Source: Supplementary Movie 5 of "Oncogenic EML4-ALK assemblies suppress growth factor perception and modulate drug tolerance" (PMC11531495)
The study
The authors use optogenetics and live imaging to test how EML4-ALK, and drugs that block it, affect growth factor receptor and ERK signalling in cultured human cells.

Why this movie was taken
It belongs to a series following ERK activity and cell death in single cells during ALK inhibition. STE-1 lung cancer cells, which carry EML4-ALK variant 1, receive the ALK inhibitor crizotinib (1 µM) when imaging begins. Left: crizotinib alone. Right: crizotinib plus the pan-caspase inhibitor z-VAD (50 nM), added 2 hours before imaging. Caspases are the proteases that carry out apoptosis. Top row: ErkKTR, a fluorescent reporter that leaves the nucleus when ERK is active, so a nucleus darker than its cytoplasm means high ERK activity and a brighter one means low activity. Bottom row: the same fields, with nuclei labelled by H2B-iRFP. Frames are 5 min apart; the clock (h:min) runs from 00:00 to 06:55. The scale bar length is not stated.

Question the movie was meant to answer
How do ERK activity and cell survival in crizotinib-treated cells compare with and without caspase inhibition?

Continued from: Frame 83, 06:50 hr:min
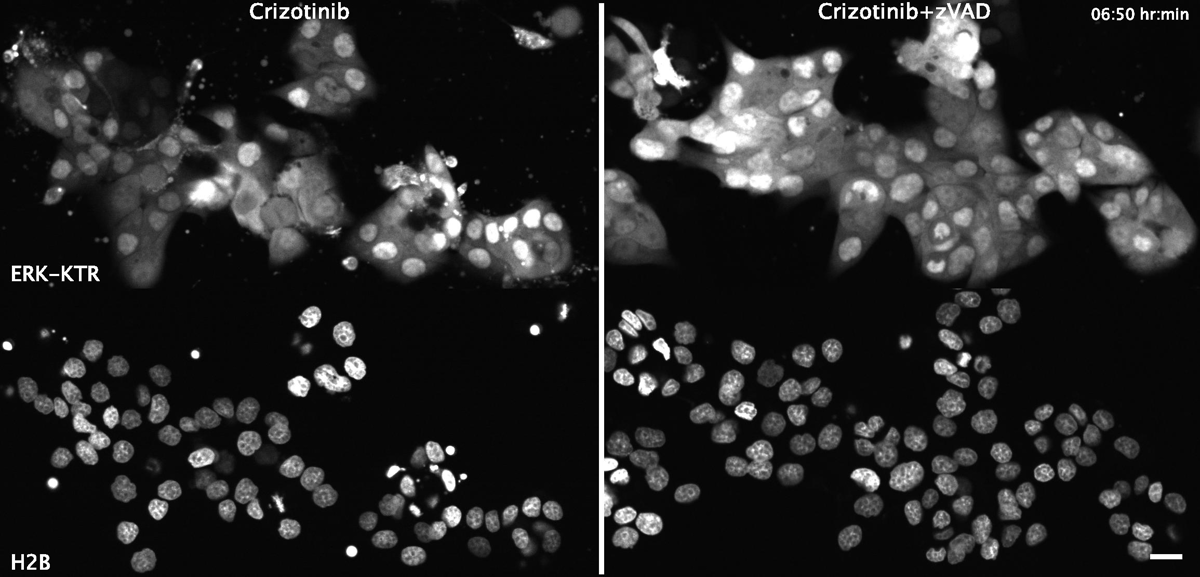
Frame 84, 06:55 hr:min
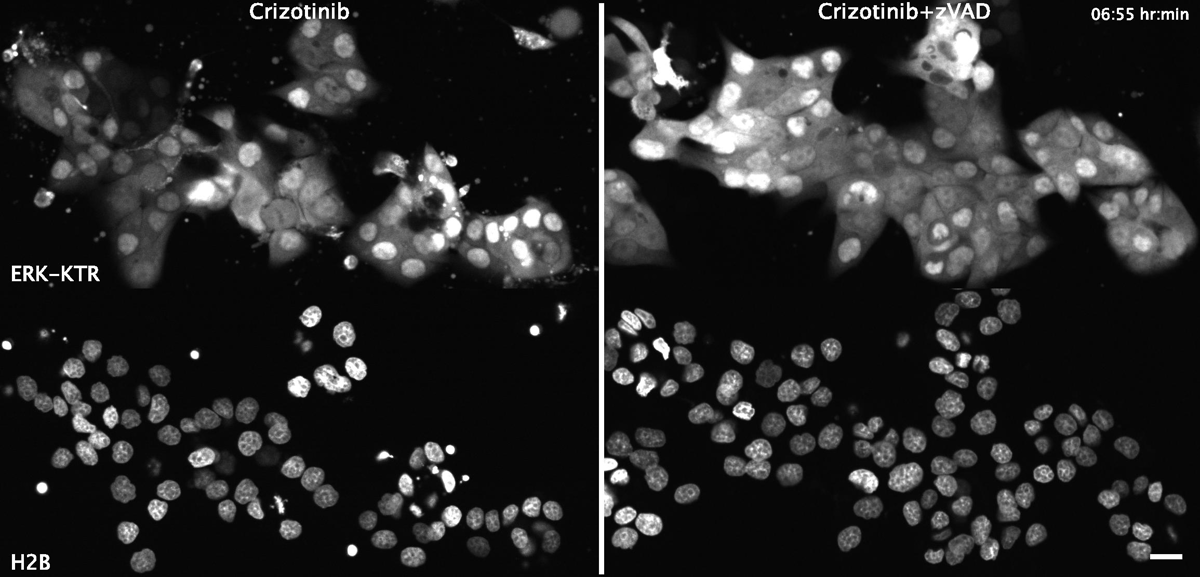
Z-VAD-treated cells start a new ERK pulse within this last five minutes, so ALK-blocked cells can still reactivate the pathway under caspase inhibition. In the main sheet, several separate nuclei lose ErkKTR together: a large nucleus that was reporter-rich becomes almost indistinguishable from its cytoplasm, and others between it and the upper-left group turn darker than their surroundings. In the upper group, nuclei beside the ragged, dying cell also empty. A shared diffusible signal is plausible, but the sheet's pulse has no clear new death at its centre. Most other nuclei keep their ErkKTR.

Crizotinib-only neighbours in the central island seem to refill with reporter as the right-hand island's apoptotic fragments persist.

Overall, both treatments show rapid ERK suppression followed by brief, local pulses. z-VAD visibly lessens apoptotic fragmentation but does not reduce the pulses: following nuclei through the movie gives about 0.08 recovering pulses per nucleus per hour with z-VAD against 0.05 without. Full caspase activity therefore seems unnecessary for pulsing, although residual activity at this dose cannot be excluded.

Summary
STE-1 cells depend on EML4-ALK, which in other work drives RAS-RAF-MEK-ERK signalling from cytoplasmic condensates. At 00:00, ERK activity varies between cells. Within about 20 minutes of crizotinib, ErkKTR fills most nuclei in both treatments (median nuclear-to-cytoplasmic ratio from about 1.1 to 1.5 without z-VAD and 1.0 to 1.4 with it), showing rapid ERK shutdown before any visible death. From about 00:50, crizotinib-only cells begin dying: chromatin condenses, cells bleb and collapse within about 30 minutes, and dense chromatin bodies accumulate through 06:55. Neighbours of some dying cells briefly empty their nuclei of ErkKTR (clearly from 01:20), then refill, typically within 10-50 minutes. Such pulses fit a locally released ligand acting on growth factor receptors that ALK block leaves responsive; the paper's companion movie description reports that they depend on EGFR and MMPs, though neither ligand nor receptor is visible here. z-VAD-treated cells fragment less, yet also pulse from 01:20, most often between 03:00 and 04:30, again at 05:45, and finally at 06:55. Low ERK returns after most pulses, so these cells show transient reactivation rather than sustained escape. Some cells still enter and complete mitosis in both treatments.

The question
The movie largely answers it for these two fields. Survival differs visibly: crizotinib-only cells leave debris and dense chromatin bodies at 02:10, 03:30, 05:55 and 06:55, while the z-VAD sheet stays largely intact. Protection is incomplete, with z-VAD deaths or probable deaths from about 01:30, 02:20, 03:05 and 06:30. Initial ERK suppression is similar in both (00:20 compared with 00:00). Pulses accompany several crizotinib-only deaths (01:20, 02:30, 04:05, 06:10), but occur under z-VAD too, sometimes without a visible death. z-VAD does not make pulses rarer: recovering pulses number 26 in about 495 nucleus-hours with crizotinib alone and 53 in about 643 with z-VAD (0.05 and 0.08 per nucleus-hour). That excess should not be read as stimulation, because there is one field per treatment with different starting islands and automated tracking loses dying cells. In the companion movie, drug-free cells stay largely intact over the same seven hours, so the deaths follow ALK inhibition. With a low z-VAD dose and no caspase-activity readout, residual caspase activity remains possible.

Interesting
First, mitosis stalls in both treatments. With crizotinib alone, one upper-island nucleus re-forms lobed by 02:10 and another stays condensed from 02:45 to 06:50 without clear daughters, although a left-island cell goes from condensation to separation between 03:05 and 04:20. With z-VAD, one plate cell dies at about 03:05, another plate persists for over two hours, and an upper cell stays condensed for about three hours before turning ragged. Off-target kinase effects, ALK loss or imaging stress could delay division. Fairly sure of delay, unsure of cause; test with a tubulin marker, lorlatinib and unlit or vehicle controls.

Second, groups of z-VAD-treated cells pulse together without an obvious adjacent death, notably at 03:55 and 06:55. Living cells might release ligand, or a source might lie outside the field or focal plane. Fairly sure of the pulses, unsure of the source; test with EGFR or ADAM17 inhibitors combined with z-VAD, a caspase reporter and higher z-VAD doses.

Third, two bright cells in the upper-left z-VAD group contract, at 01:15-01:30 and from about 02:15, and keep compact, unfragmented nuclei for hours; neighbours of both pulse as they contract, and the second turns vacuolated after 06:15. Stalled apoptosis or a slower, caspase-independent death could explain this. Low to moderate confidence from two cells; test with membrane-integrity dyes, a caspase-3 sensor and RIPK1 inhibition.

